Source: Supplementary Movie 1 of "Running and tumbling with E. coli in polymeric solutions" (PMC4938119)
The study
The authors track swimming E. coli in a water-like buffer and in dilute polymer solutions of different type, molecular weight and concentration, and test how fluid viscosity and elasticity affect run-and-tumble motility.

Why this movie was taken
It shows a tracked cell in each of two fluids, side by side. Left panel ("Buffer"): Newtonian, water-like buffer (67 mM NaCl). Right panel ("Polymer"): polymer solution at 225 ppm; the supplement does not name the polymer, but the text cites this movie when discussing carboxymethyl cellulose (CMC). The methods for free-swimming cells give wild-type K12 MG1655, in a thin liquid film about 80 µm thick, imaged by phase contrast at 30 frames per second. There is no fluorescent marker. The yellow line drawn on one cell in each panel is a computed overlay showing the instantaneous orientation of the cell body's long axis; other cells in view are not marked. Both panels are labelled "3x speed"; no clock is printed. Scale bars 10 µm.

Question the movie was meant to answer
How does the orientation of a swimming cell's body behave over time in buffer and in polymer solution?

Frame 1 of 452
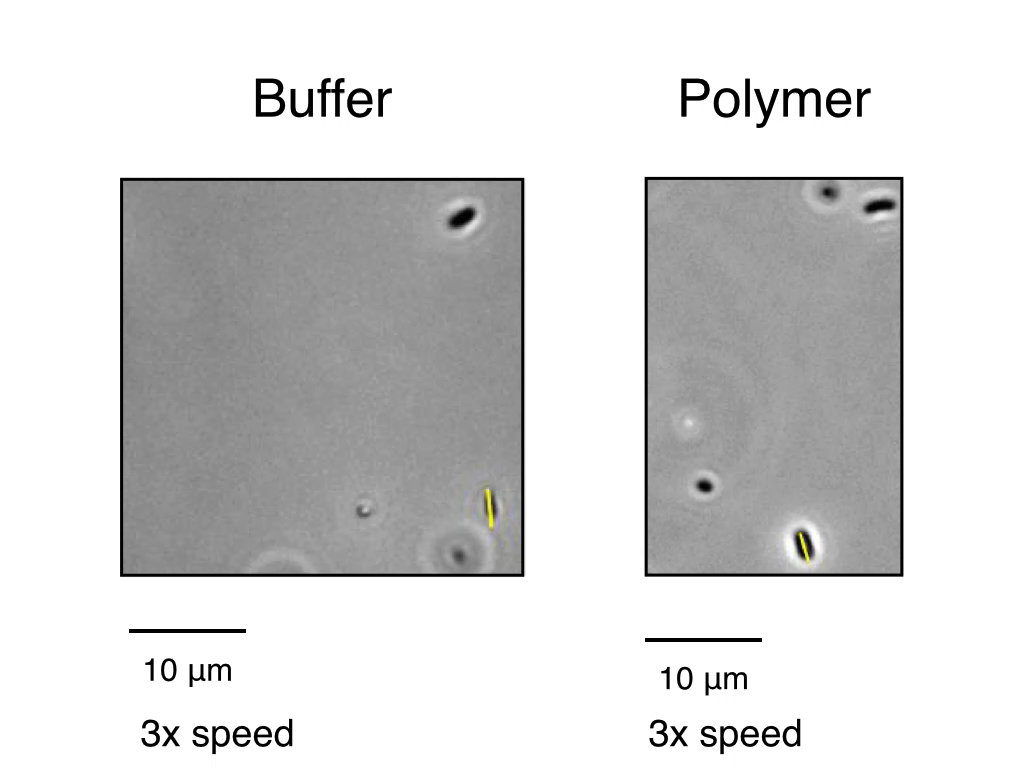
Each tracked rod is an E. coli cell about 3 µm long, driven by several helical flagella that phase contrast cannot resolve here. In work on this species, ion-driven motors turning counterclockwise gather the filaments into a bundle that pushes the cell along a run. When CheY-P makes one or more motors switch to clockwise, the bundle partly comes apart and the cell tumbles to a new heading. Because swimming is torque-free, the body counter-rotates against the bundle, and since the bundle usually pushes off-axis, the body also wobbles about its path. The body-axis line therefore reports two things: fast wobble within runs and larger reorientations at tumbles. The comparison asks whether dissolved polymer, by adding viscosity or elastic stress around body and bundle, alters either one.

At this moment both tracked cells lie nearly in the focal plane, their long axes pointing in similar directions, so they start from comparable orientations. Neighbouring cells appear as rods, compact dark spots or blurred rings, consistent with cells tilted or at different depths in the thick film. One frame cannot show whether either cell is running, tumbling or drifting, so no difference between the fluids can be read yet.

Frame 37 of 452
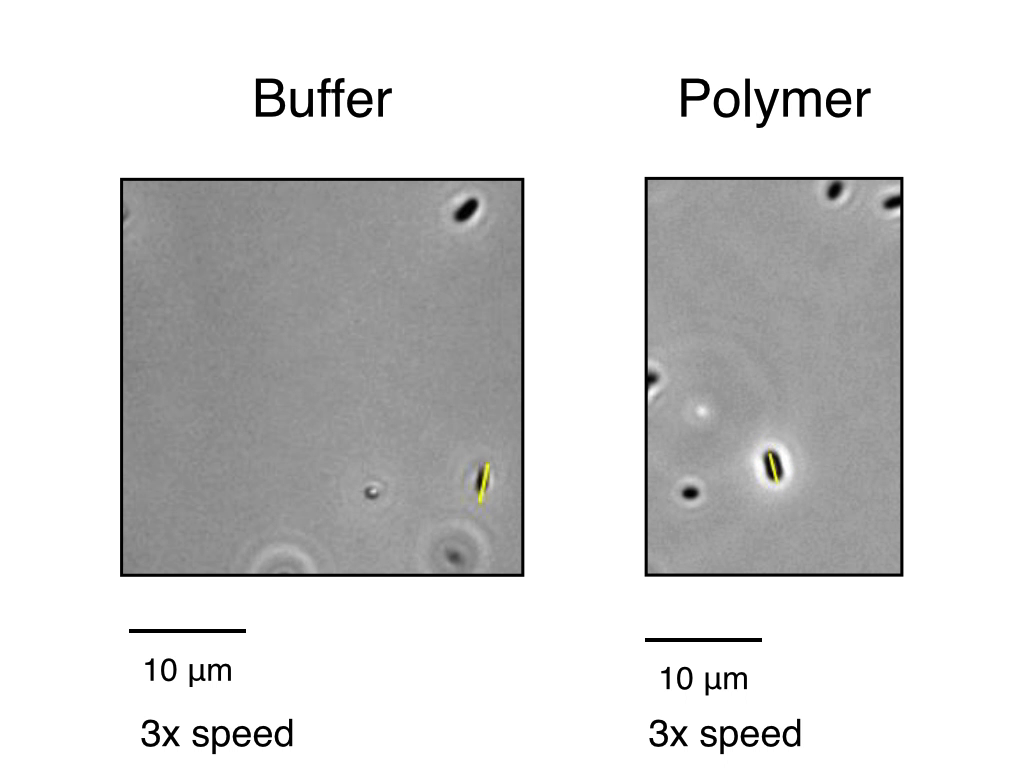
The polymer cell is in a smooth run: it travels about 7 µm close to its own long axis, and the axis hardly changes angle. Its neighbours shift far less, so the bundle is driving it, not drift. A steady body suggests that the bundle is pushing close to the body axis and that the cell has not tumbled.

The buffer cell swings instead of holding a heading. Its axis tips to almost 20° on one side of upright, swings about 75° across to the other, then returns to the first side, while the cell nets only about 2 µm, little more than the nearest small neighbour. Returning to nearly the same angle fits wobble better than a tumble, which usually leaves a new heading. The unmarked rod in the same fluid wanders through only about 30°, so flagellar torque is more likely than Brownian rotation.

Polymer stress or added drag may be holding the body in line with its bundle, but one cell per fluid cannot exclude differences in flagella or swimming vigour.

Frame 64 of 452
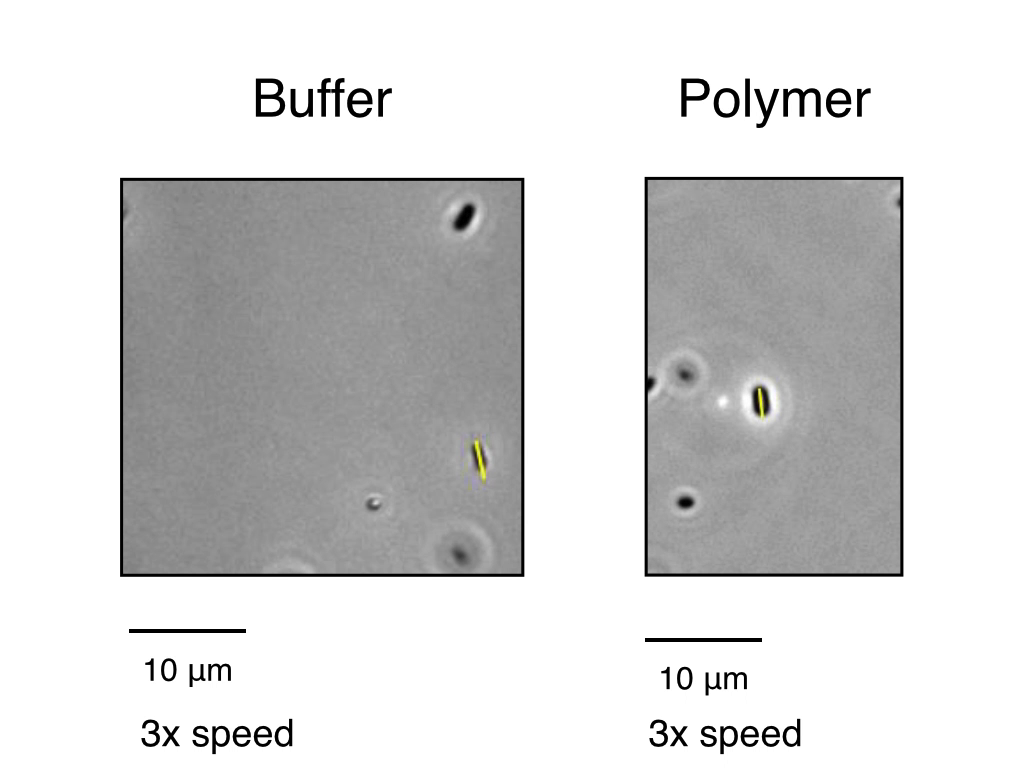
The polymer cell is still in the same run, with no sign of a tumble. It advances nearly 6 µm along its own axis, which turns only about 10°, a gradual curve with no visible wobble. Its flagella are probably still bundled and pushing nearly in line with the body.

The buffer cell swings through almost 60°: its body tips to about 45° from upright, then comes back to near upright. It nets about 2 µm of travel, along roughly the middle of these swings, which again favours wobble over a tumble, although a brief loosening of the bundle cannot be excluded. Its neighbours wander by up to 1 µm without sharing its direction, so the progress is probably self-propelled. Each camera image is held for three file frames, and the outermost tilts come about eight images apart, close to four swings per second if the images were taken at the published 30 per second. A body rotation near 24 Hz, as used for E. coli in other work [PMC5435708], could look this slow at that image rate, so the true rate may be higher.

The authors propose that polymer elasticity suppresses wobble and aids forward motion; this pair fits that, but does not separate elasticity from viscosity or cell-to-cell variation.

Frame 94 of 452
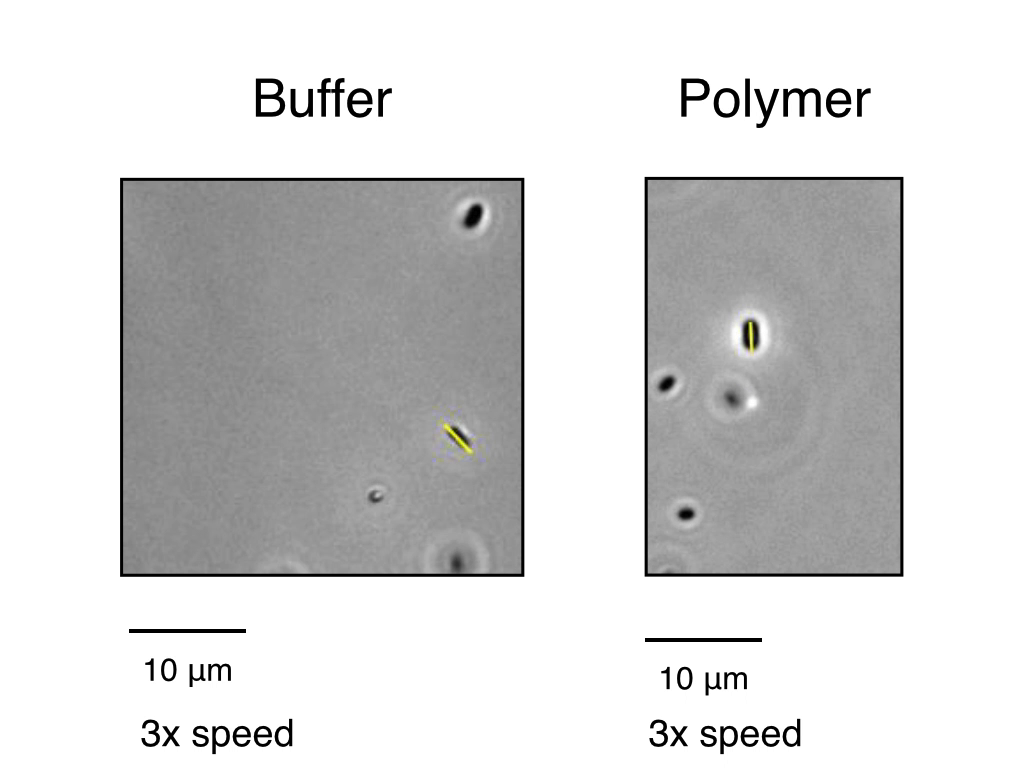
The polymer cell is still in its run, a little slower than at the start: it advances nearly 6 µm, with its body within about 10° of one heading. A blurred neighbour moves more than 4 µm and a bright, out-of-focus one about 2.5 µm, both mostly sideways across its path, while the others shift less. Some flow may be moving these cells, but none goes the tracked cell's way, so its own bundle is driving it.

The buffer cell keeps wobbling: its body tips until it lies about 50° from upright along the run, swings back to about 10°, then tips again, while moving almost 3 µm. This repeated return strengthens wobble over a series of tumbles. Its path now follows the more tipped side of the swing, so its mean heading may also be drifting.

A rod swept partly broadside meets more drag, so wobble could contribute to slower progress. The authors propose that polymers stretched in the curved flow around a turning body generate tension that pulls it back into line. The steady polymer cell fits this, but better-aligned flagella would too, and in other work suspended colloids that do not stretch also reduced wobble [PMC9251625].

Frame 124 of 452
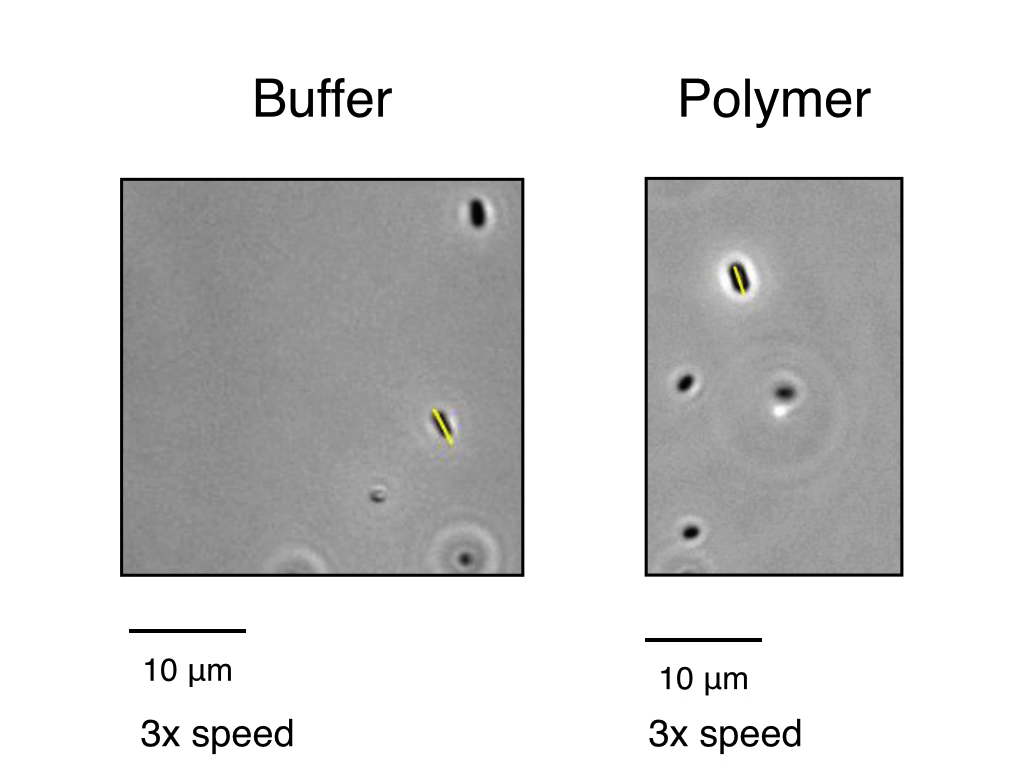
The polymer cell remains in one run, but its heading bends steadily: it advances about 5 µm while its body rotates roughly 15° in one direction, without swinging back. So smooth a turn argues against a tumble. Rotational Brownian motion, a slightly off-axis bundle or drag from a nearby surface could each cause it. A blurred neighbour crosses in a different direction, so flow is not carrying them together.

The buffer cell completes another swing: its body comes up from about 45° to 15° from upright, tips to almost 60°, then returns to about 30°, for less than 2 µm of progress. An unmarked rod nearby turns by a similar total, but irregularly and with little travel, as a passively rotating cell might. The tracked cell's regular reversals at about the same interval as before are therefore better explained by flagellar torque.

The contrast is therefore between back-and-forth wobble and slow heading drift: polymer may damp the first without fixing the second. Differences in flagellar arrangement remain an alternative.

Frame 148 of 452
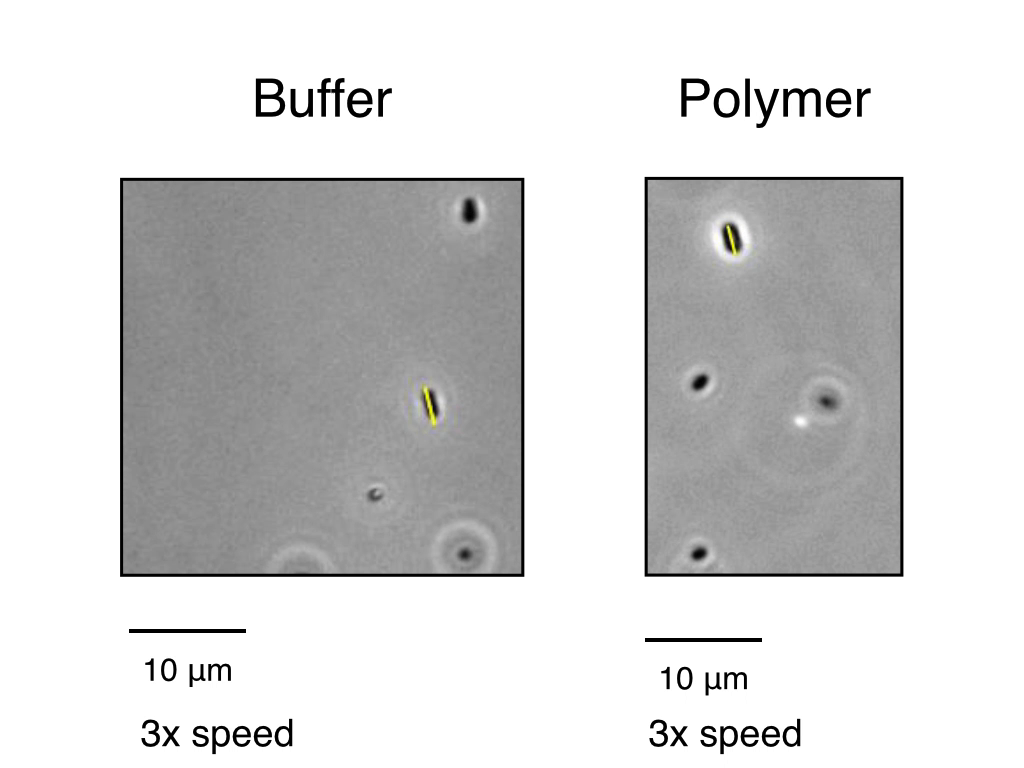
The buffer cell goes through another large body swing. Its axis goes from about 30° to nearly 70° from upright, then back to about 15°, moving slowly near the extreme and fastest midway. It gains about 2 µm, again along a line inside the swing rather than along whichever way the body happens to point. That repeated decoupling of body angle from travel is expected if the bundle pushes off-axis, and it strengthens wobble over tumbling. Slow extremes and a fast middle are what a three-dimensional precession looks like when projected flat.

The polymer cell continues its run, but its earlier turn has stopped: its axis now stays within about 13–18° of upright. It covers about 3.5 µm close to that axis, roughly two-thirds of its starting rate. One in-focus neighbour moves nearly 2 µm almost the opposite way and another about 1 µm sideways, so opposing flow, weaker thrust or tilt out of plane could contribute. Its body stays aligned even while slower, so steadiness is not just a sign of fast swimming.

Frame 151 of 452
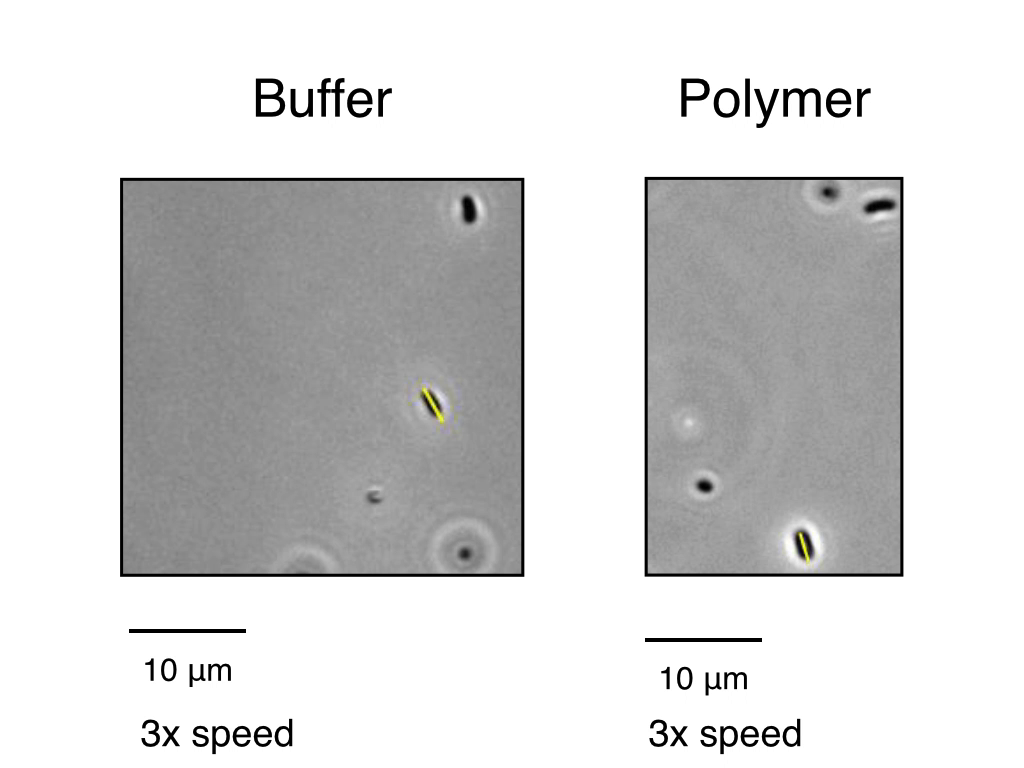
The polymer cell has not reversed or leapt. It sits about 27 µm back along its path, while its neighbours are all replaced or displaced at once, so the polymer clip has almost certainly restarted. That distance matches the sum of its earlier advances, so the completed run was nearly straight. The straight line between its two ends lies within about 10° of the body axis at either end. Its slow heading changes therefore largely cancelled, consistent with a bundle that stayed intact and pushed nearly in line with the body. Further polymer frames may only repeat this run, so they would not be independent evidence.

The buffer panel continues without a break. Its cell tips again, from about 15° to 30° from upright, with at most about 0.3 µm of displacement. Rotation this much faster than progress fits the start of another wobble swing, probably driven by an off-axis bundle, but this is a single step between camera images and cannot distinguish it from a brief tumble.

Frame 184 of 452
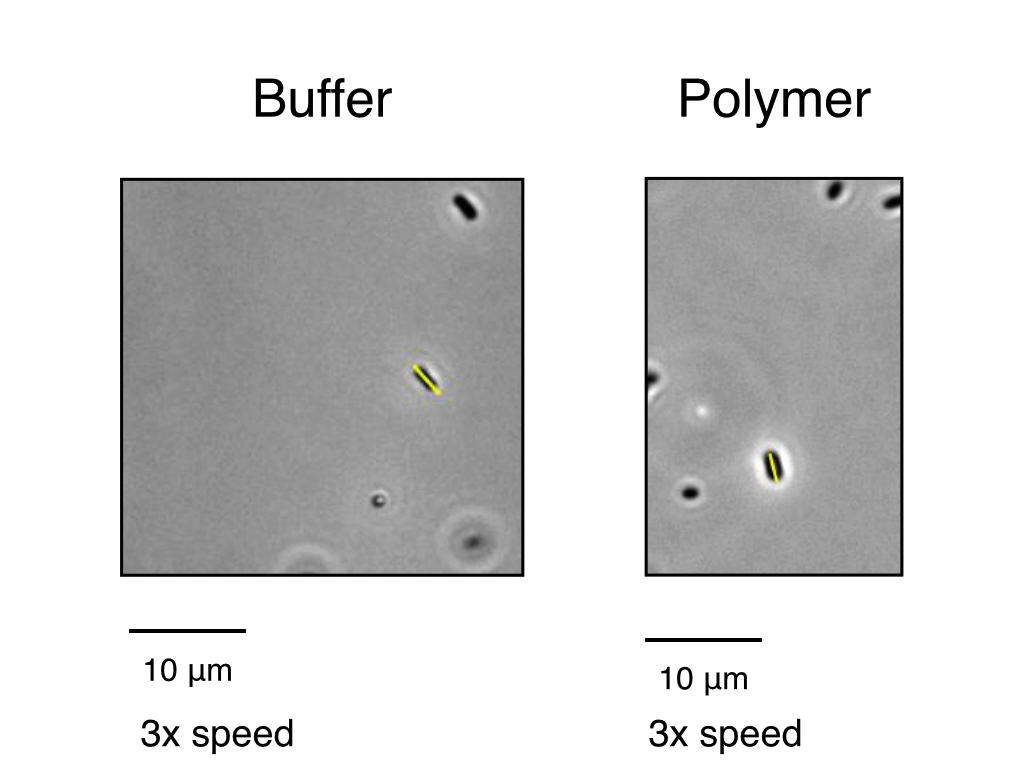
The buffer cell completes another wobble swing and makes the next while still swimming. Its axis tips from about 30° to almost 60° from upright, returns to roughly 10°, then tips to about 55° and starts back, while the cell gains about 2 µm. Its net path lies nearer the upright side of that swing, so the earlier hint that its mean heading was drifting toward the tipped side is weakened. An intact bundle pushing off-axis would produce this repeated turning around a persistent direction.

The unmarked buffer rod rotates about 30° with a small reversal and little travel, as a Brownian rotor might. Reversal alone is therefore not evidence of flagellar torque; the tracked cell's larger, regularly recurring swings, coupled to forward progress, make the stronger case.

The polymer cell advances about 7 µm with its axis staying close to 10–15° from upright. This matches its first recorded interval, as expected after a restart, so it adds no independent evidence that polymer suppresses wobble.

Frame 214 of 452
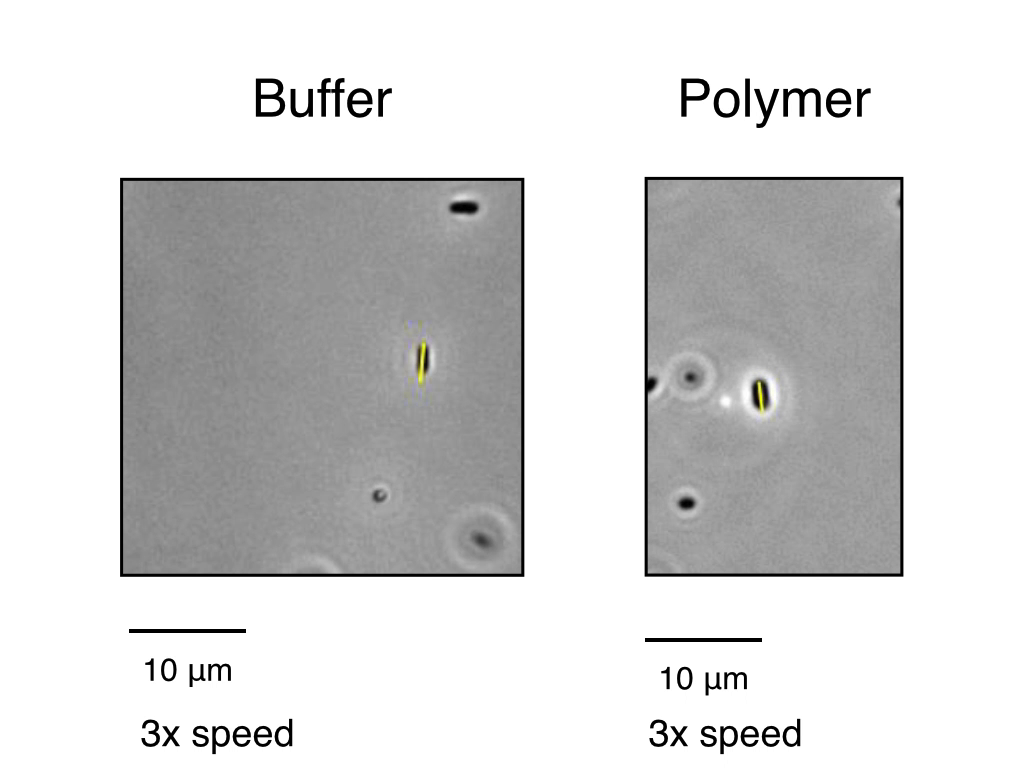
The buffer cell keeps wobbling around a persistent heading. Its axis rises from about 40° to just over 10° from upright, tips back to 50°, then swings through upright to a few degrees on the other side, with most of that last turn coming at the end. The cell gains only about 1.5 µm, along a line near the upright side of the swing; the nearest small neighbour shifts about 0.5 µm, no more than Brownian wandering would give. The last turn goes no further past upright than the first swings did, and it comes at the usual interval of about seven camera images. An off-axis bundle therefore still explains it best, though only a return would exclude the start of a tumble.

The unmarked buffer rod turns nearly 50°, mostly late and almost in place; Brownian rotation remains plausible, though weak flagellar activity cannot be excluded.

The polymer cell advances about 6 µm with its axis turning less than 10°, closely repeating its second recorded interval. It still adds no independent evidence for polymer suppressing wobble.

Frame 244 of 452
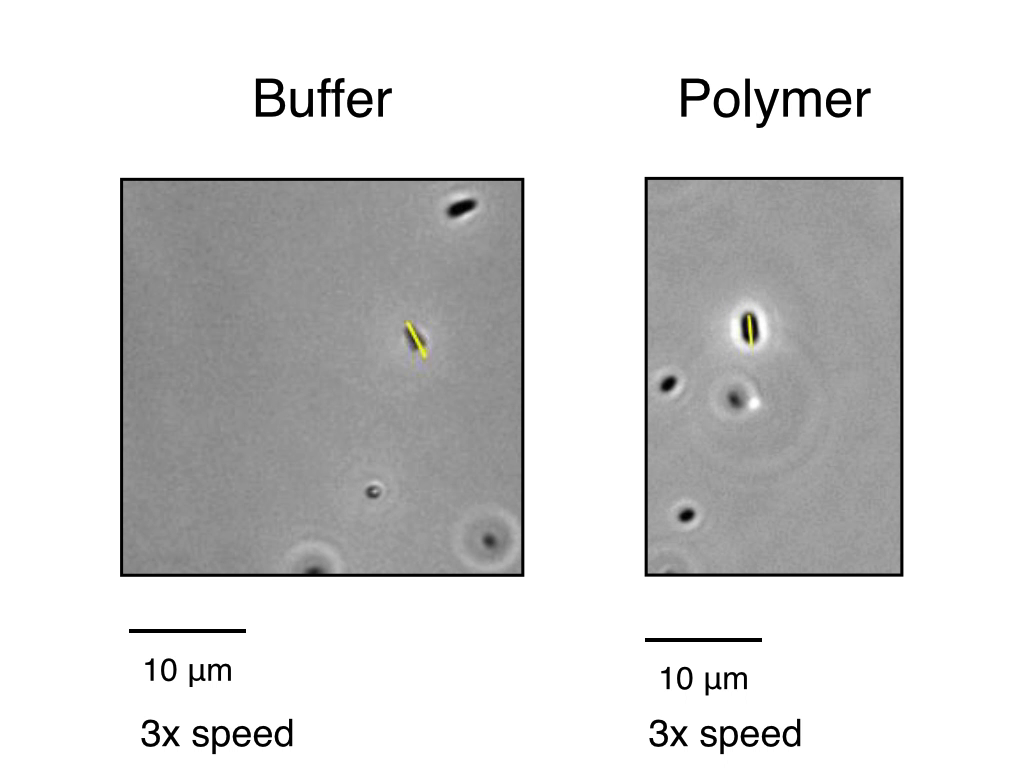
The buffer cell's axis comes back, as expected if its swing through upright was wobble rather than the start of a tumble. From a few degrees past upright, the body tips quickly to just over 50°, returns to just past upright, then tips again to nearly 30°. Meanwhile the cell gains about 2 µm along a line inside the swing. A bundle pushing off-axis would make the body precess like this around a persistent heading. The nearest small neighbour moves about 0.6 µm, no more than Brownian wandering would give, so most of this progress is probably swimming.

The unmarked buffer rod turns only about 20°, with a small reversal and almost no travel, consistent with Brownian rotation.

The polymer cell advances nearly 6 µm close to its body axis, which varies by only a few degrees. A blurred neighbour again crosses by more than 4 µm, as in the third recorded interval, so this remains a replay of the same smooth run.

